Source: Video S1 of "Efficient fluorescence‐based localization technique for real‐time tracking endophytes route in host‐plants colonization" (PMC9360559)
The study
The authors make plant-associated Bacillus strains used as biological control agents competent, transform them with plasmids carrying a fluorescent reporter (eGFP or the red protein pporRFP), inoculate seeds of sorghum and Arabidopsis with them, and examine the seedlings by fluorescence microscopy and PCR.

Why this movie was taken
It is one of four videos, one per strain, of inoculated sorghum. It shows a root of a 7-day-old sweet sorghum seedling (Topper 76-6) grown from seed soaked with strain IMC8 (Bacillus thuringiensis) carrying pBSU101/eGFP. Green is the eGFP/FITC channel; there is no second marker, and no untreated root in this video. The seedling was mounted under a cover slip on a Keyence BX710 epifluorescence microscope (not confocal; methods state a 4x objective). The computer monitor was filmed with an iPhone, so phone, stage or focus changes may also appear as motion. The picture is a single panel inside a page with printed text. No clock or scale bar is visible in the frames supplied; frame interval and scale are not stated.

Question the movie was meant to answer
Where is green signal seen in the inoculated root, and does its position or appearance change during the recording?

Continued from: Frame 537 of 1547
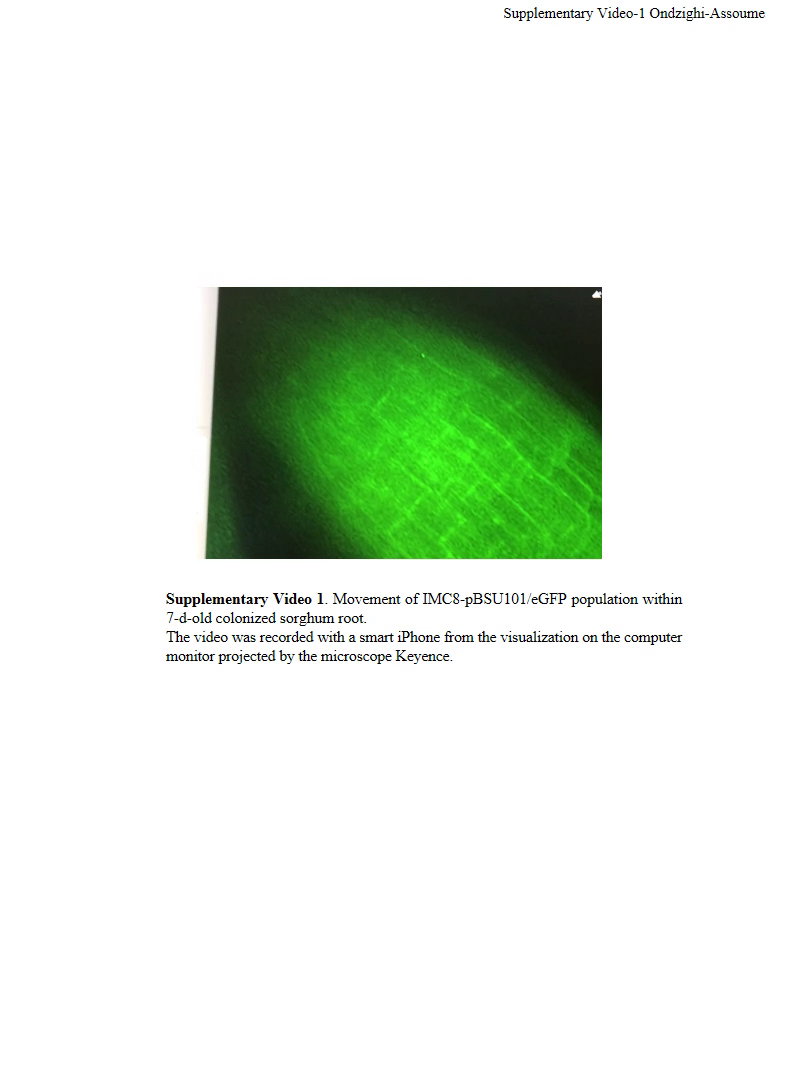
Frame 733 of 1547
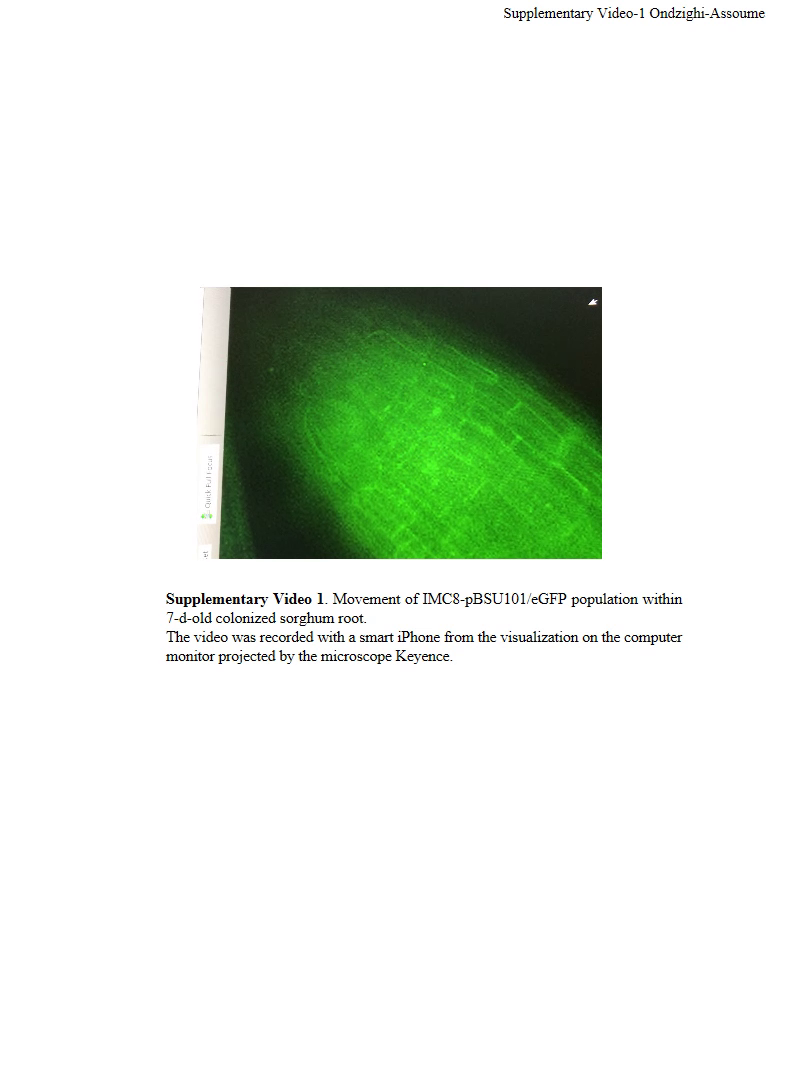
The root's cells have not rearranged; a different layer of them has come into focus, and this is the first real change in which structures carry sharp signal. The long side walls and hooked segments of the mid-root soften, while a long, closed cell outline near the upper flank, a curved wall on the opposite flank and brighter short cross-walls in the older files emerge. A compact interior speck near the upper flank emerges with them. These changes are scattered, and over the six or so seconds this probably spans, cells cannot grow new walls, nor bacteria assemble continuous outlines by division. The new layer may be epidermis or root cap; its depth is unknown.

Bacteria could enter or leave view through such refocusing without moving, so appearance here is not evidence of migration; the speck could equally be a settled cluster or an autofluorescent body. The flank spot stays almost as sharp while walls beside it fade, so it may be a display or camera defect, weakening my earlier reading of it as tissue-attached. A faint speck beyond the tip could be a shed cell, debris or bacteria.

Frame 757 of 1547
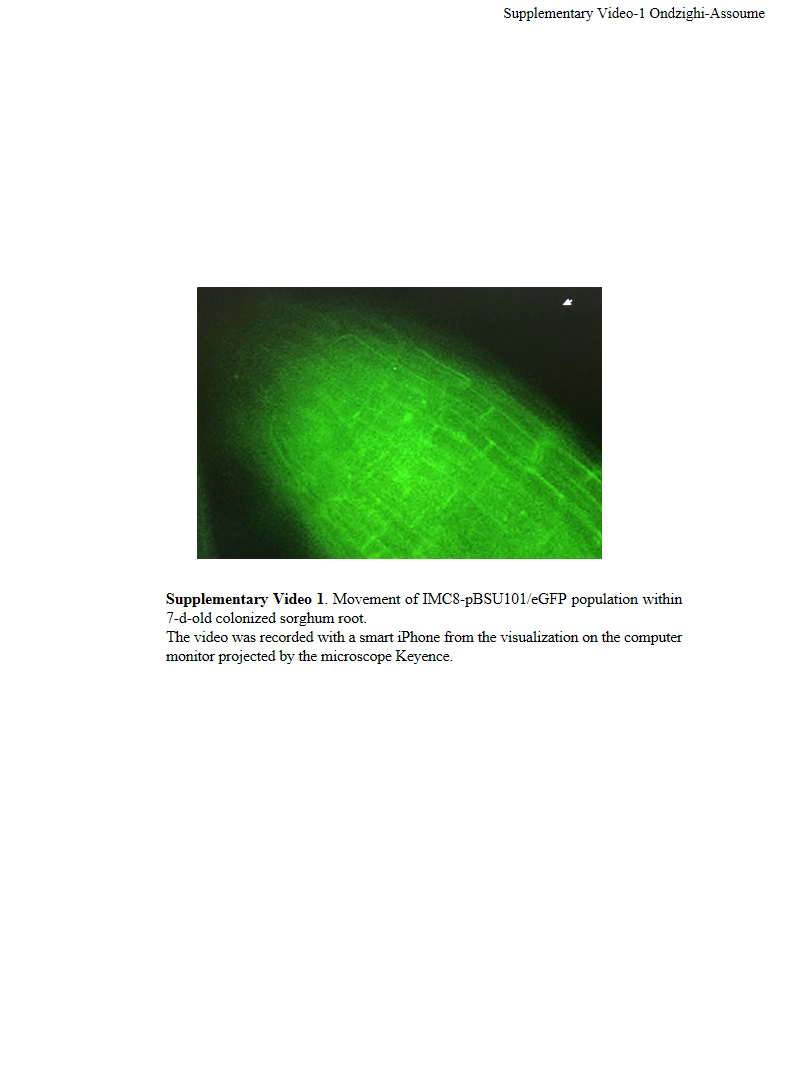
The root and its fluorescent structures show no independent movement, so this stretch again gives no evidence of bacteria travelling. The long cell outline near the flank, the short cross-walls of the older files, the mid-root spots and the flank spot shift together by nearly the same amount, as does the monitor's cursor, which points to phone movement. The interval probably lasts under a second, so slow or unresolved swimmers could still be missed.

The same newly focused cell layer persists, and its walls end slightly crisper as the passing screen ripple fades. Their continuous, closed outlines still fit wall phenolics most simply, without excluding bacteria beside them.

The flank spot slides with the tissue, so the phone-camera defect I suggested at frame 733 is now unlikely; a flaw in the monitor or microscope camera would slide too and remains possible. The speck beyond the tip also keeps its distance from the root, so it is not visibly swimming, but its identity stays open.

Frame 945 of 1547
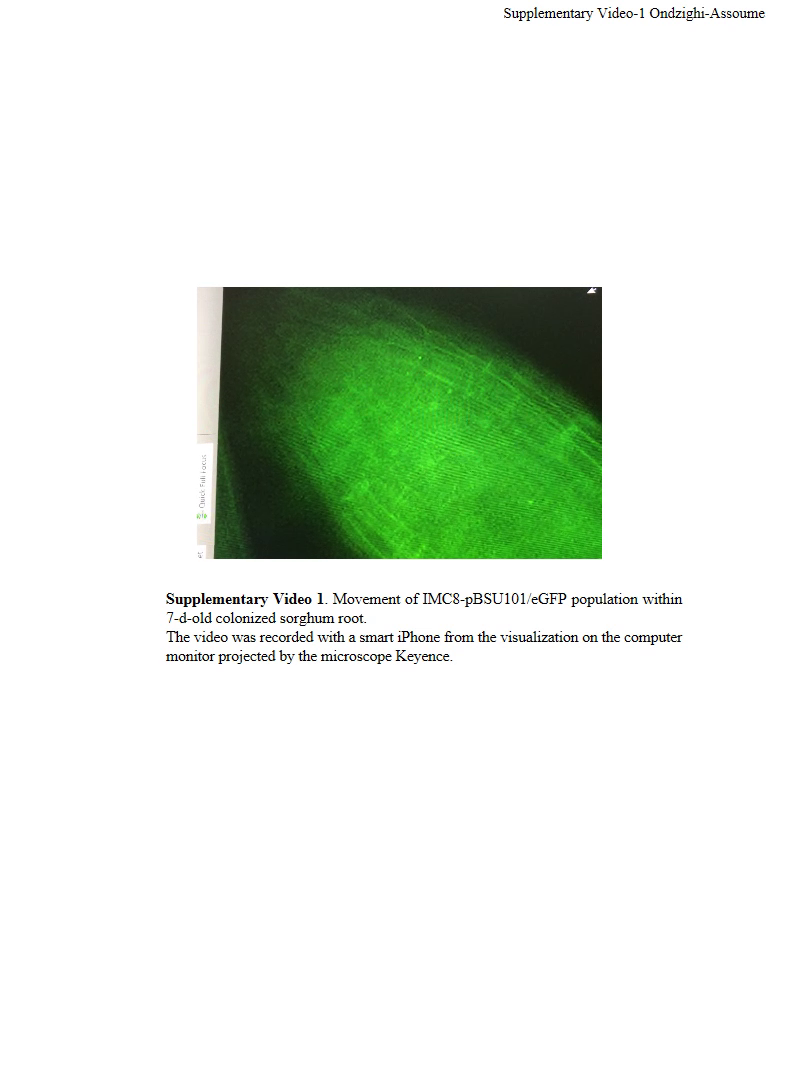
The root again presents a different set of cell boundaries, and this probably reflects another change in focal depth rather than bacterial migration. Early on, the long closed outline near the upper flank gives way to a thin wall reaching toward the tip with a curved junction, probably outer epidermis or root cap. A short bright bar sharpens in the same plane, beside the compact interior speck that came into view with the previous layer. This takes roughly a second, too fast for wall growth, division or eGFP maturation.

The structures then hold their places for about five seconds, and no bright body crosses the cells. The bar fits a wall segment; the compact speck is a better candidate for a settled bacterial cluster, but autofluorescence could match it. The interior glow only flickers slightly, giving no sign of bacterial gain or loss.

The flank spot stays equally sharp through the refocusing, so my tissue-attached reading at frame 537 now looks doubtful; a monitor or microscope-camera defect is more likely.

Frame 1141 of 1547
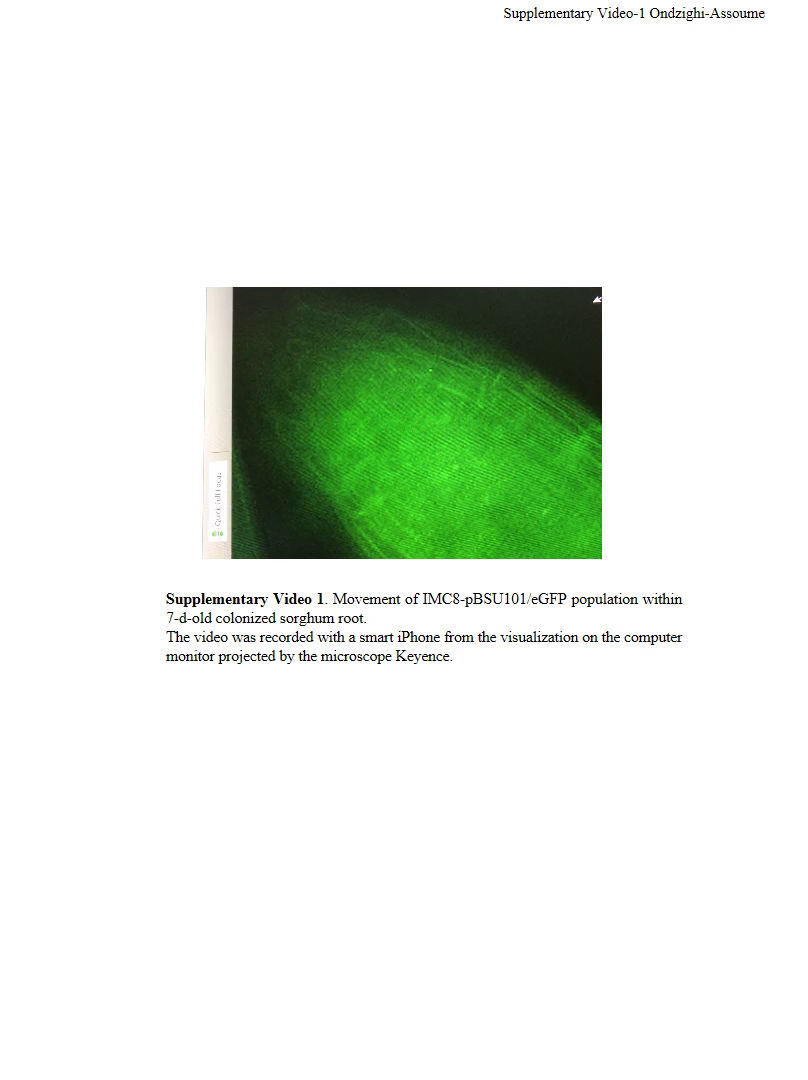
The root's cells keep their arrangement, but the fluorescent structures that are sharp change once more, so a modest shift in focal depth explains this interval better than bacterial movement. The short oblique segments among the upper-flank files become more distinct, as do thin outlines near the rounded end. The compact interior speck holds its sharpness for nearly two probable seconds, then softens where it sits to a faint smear and stays so to the end. A settled cluster or autofluorescent body would do this when leaving focus; a cluster dispersing by swimming would not need to coincide with walls sharpening elsewhere.

The interior glow rises by a few percent and subsides along with the surrounding haze while the screen border partly leaves view and returns, so exposure probably explains it; eGFP production and bacterial growth are far slower. The flank spot stays sharp while the speck fades, strengthening the view that it is a display or camera defect.

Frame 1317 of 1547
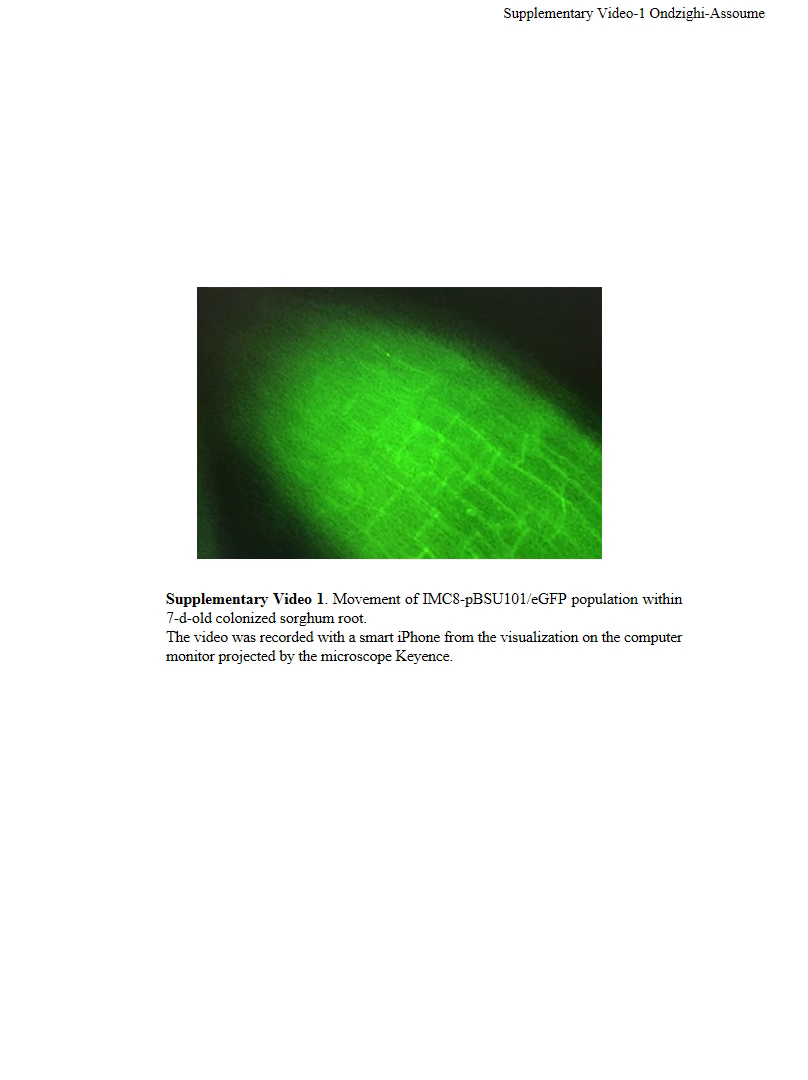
The root's cells stay in place while focus passes back through several layers, so signal that seems to appear and vanish needs no bacterial travel. The thin outlines at the rounded end soften first. The compact speck that blurred before sharpens again within about a second beside the short bar, holds its position, and fades as the long side walls and cross-walls of the earlier mid-root layer return. Its return to the same place, in step with the layer around it, strengthens the case for a fixed body, either a settled cluster or an autofluorescent particle.

Near the end, the view switches in about a tenth of a second to a neighbouring plane, where cross-walls and side walls close into box-like cells, a continuous pattern that wall phenolics explain most simply. A faint closed ring also appears near the flank behind the tip, perhaps a cell outline or trapped bubble. The rounded bright spots and bent segments among the cells resemble the early mid-root structures and are better bacterial candidates, but nuclei or walls at another depth also fit. So sudden a change across the whole root belongs to refocusing, not to eGFP production or bacterial gathering.

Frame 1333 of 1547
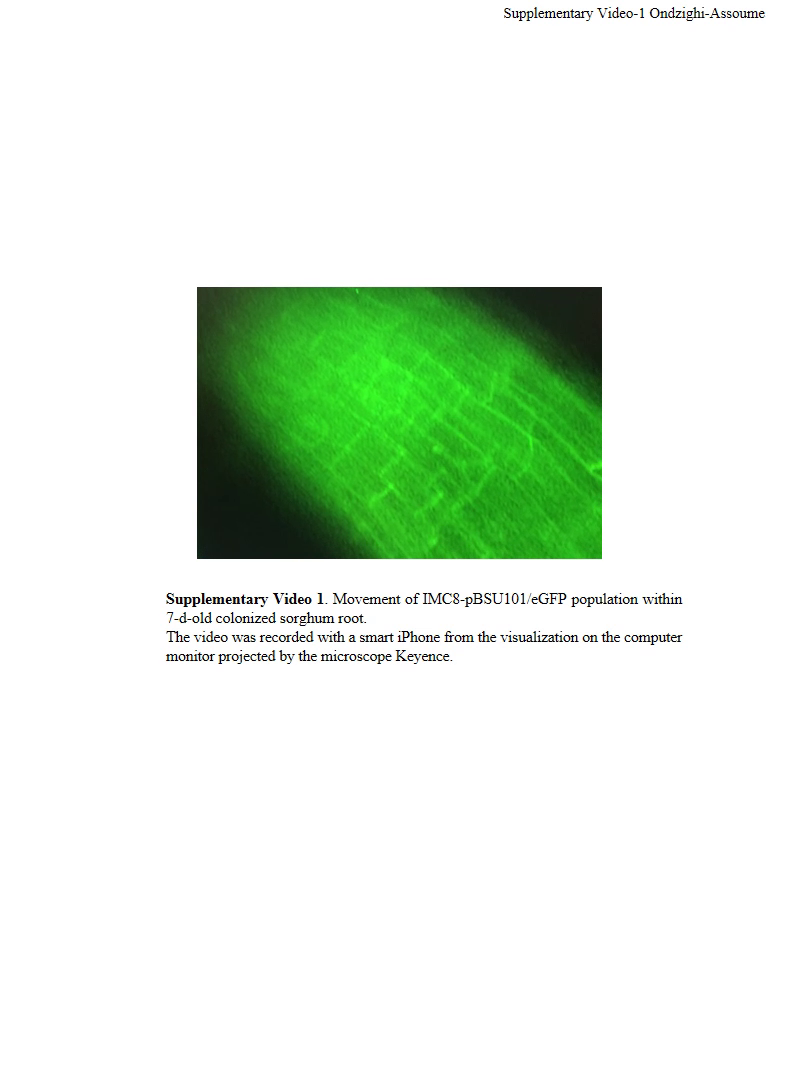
The root's signal again stays locked to its cell architecture, so nothing here shows bacteria travelling. The round mid-root spot, the bent segments around it, the curved end of the long side wall and the flank spot all slide by nearly the same amount as the view moves into older tissue. At ordinary phone rates this lasts about half a second, in which a swimming rod would cover only a small part of a cell, so it is a weak test of motility.

The slide reveals a bright stepped cross-wall near one flank and a bright wall junction at the other, apparently the same ones seen early in the movie. Their return after several refocusings, with the same neighbours, suggests that the sharp pattern belongs to stable structures at one depth: phenolic-rich walls most simply, or bacteria settled along them. The round spot still sits between walls and remains a better bacterial candidate, though a nucleus would fit too.

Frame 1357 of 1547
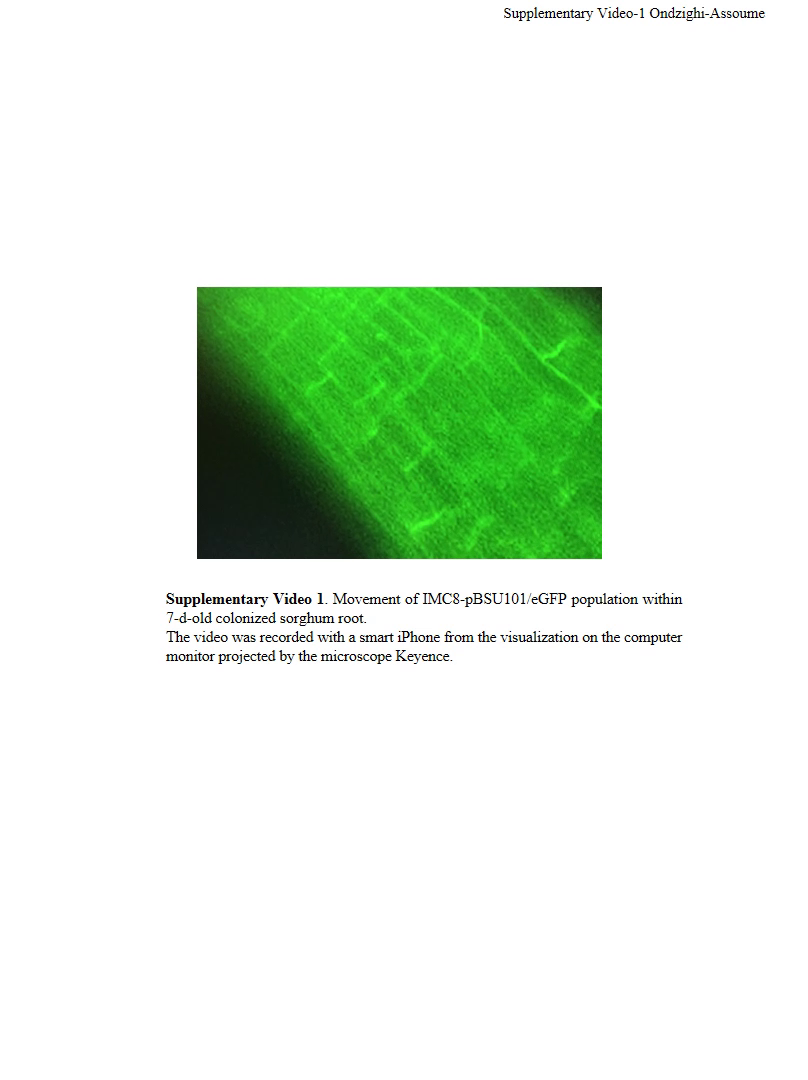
The root's fluorescent pattern again stays locked to its cell files as the view slides further from the tip, so no bacterial travel is visible. The round mid-root spot, the bent segments, the stepped cross-wall on one flank and the bright junction on the other all slide with nearly unchanged spacing. This probably lasts just under a second, so unresolved swimmers could still be missed.

The slide brings back older tissue, where the strong bar across a flank file, first seen around frame 381, reappears in the same place. On the opposite flank, the bright junction resolves again into the strong cross-wall visible there since the start. They outshine neighbouring walls, which could mean more phenolics or bacteria lodged at those cell ends. Wall orientation could also do this: a wall standing edge-on to the light path puts more fluorescent material into one line than a tilted one, so uneven brightness alone does not identify colonised walls.

The interior glow mostly stays behind with the tip region. Older cells may be dimmer because vacuoles fill them as they elongate, although exposure also affects this comparison. Hazy patches between the files are probably out-of-focus walls, but clusters at another depth would look similar.

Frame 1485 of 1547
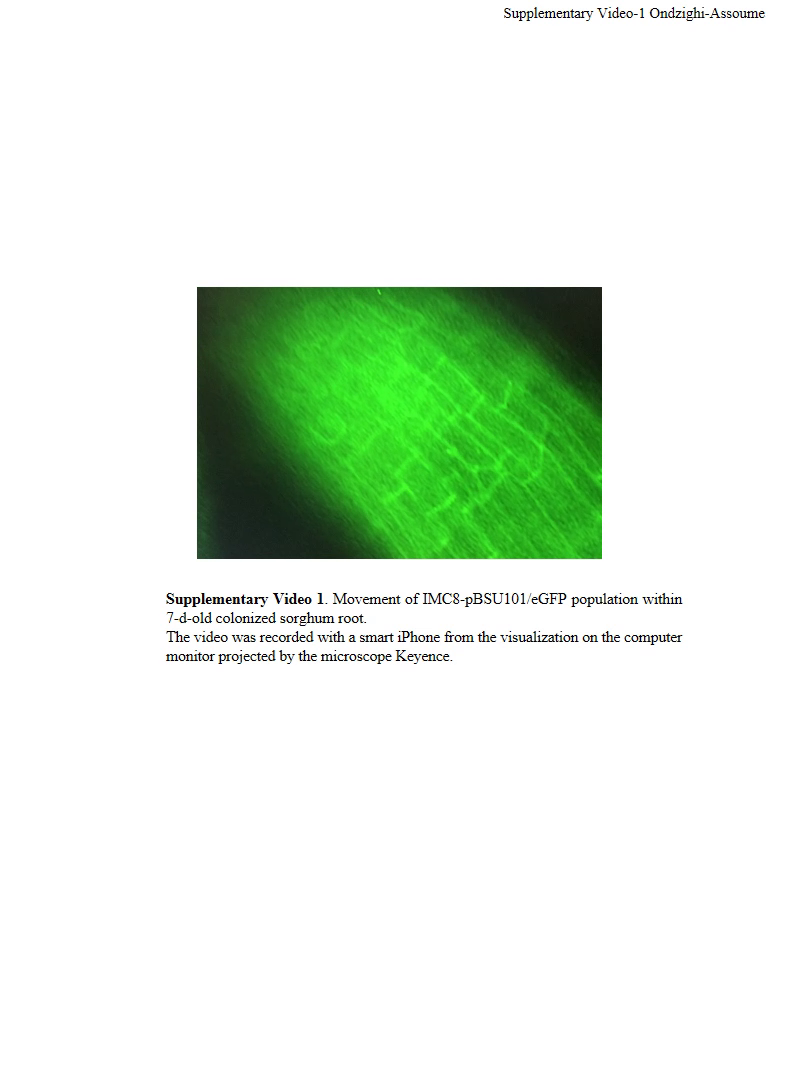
The root's focal plane shifts slightly again while its cells stay in place, and this changes how one bacterial candidate reads. During the pause over older tissue, a bent wall becomes distinct among the mid-root cells, and the round spot now appears at its end instead of standing alone between walls. The change is complete within about half a second and the other segments keep their positions, so it needs no bacterial arrival. It makes the spot a likelier wall corner seen at another depth, although a cluster lodged at that corner or a nucleus is not excluded.

The view then swings back to the tip with the stepped cross-wall, bent segments and curved end of the long side wall at nearly the same spacing. The interval probably lasts about four seconds, long enough for swimming rods to cross part of a cell, though single ones would remain unresolved. The rounded epidermal protrusion beside the strong cross-wall reappears where it was seen before. Its lack of visible growth does not exclude a young root hair, since hairs typically lengthen only about a micrometre per minute.

The faint closed ring near the flank behind the tip becomes distinct and travels with the tissue, as a cell outline or trapped bubble would. The interior glow returns with the apical region, as before, supporting a fixed tissue contribution, although exposure may alter its strength.

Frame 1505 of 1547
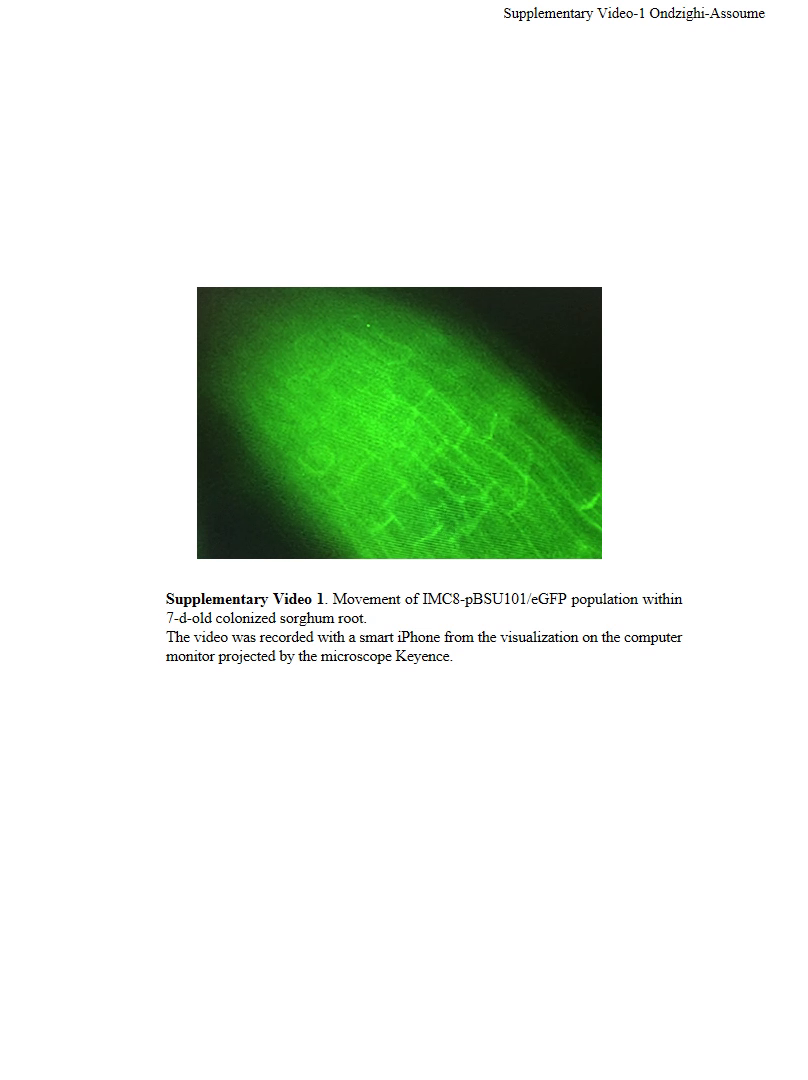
The root's cells and their fluorescent structures move as one body, so bacteria again show no travel of their own. The stepped cross-wall, bent mid-root segments, flank spot and closed ring shift by nearly the same amount, mostly early on, and then almost settle. This probably lasts about two-thirds of a second, too short for a strong test of swimming.

The ring keeps its shape and place among the cells as the streaking from the fast return clears, so it is a real structure rather than a blur artefact. A cell outline or trapped bubble still fits. A thin curved wall near the tip also becomes clearer, probably an outer cell boundary, and the bright flank junction comes back into view.

The interior glow falls together with the surrounding haze, mostly within the first quarter-second. Bacterial loss or eGFP turnover could hardly be so fast and widespread, so exposure or viewing angle is more likely.

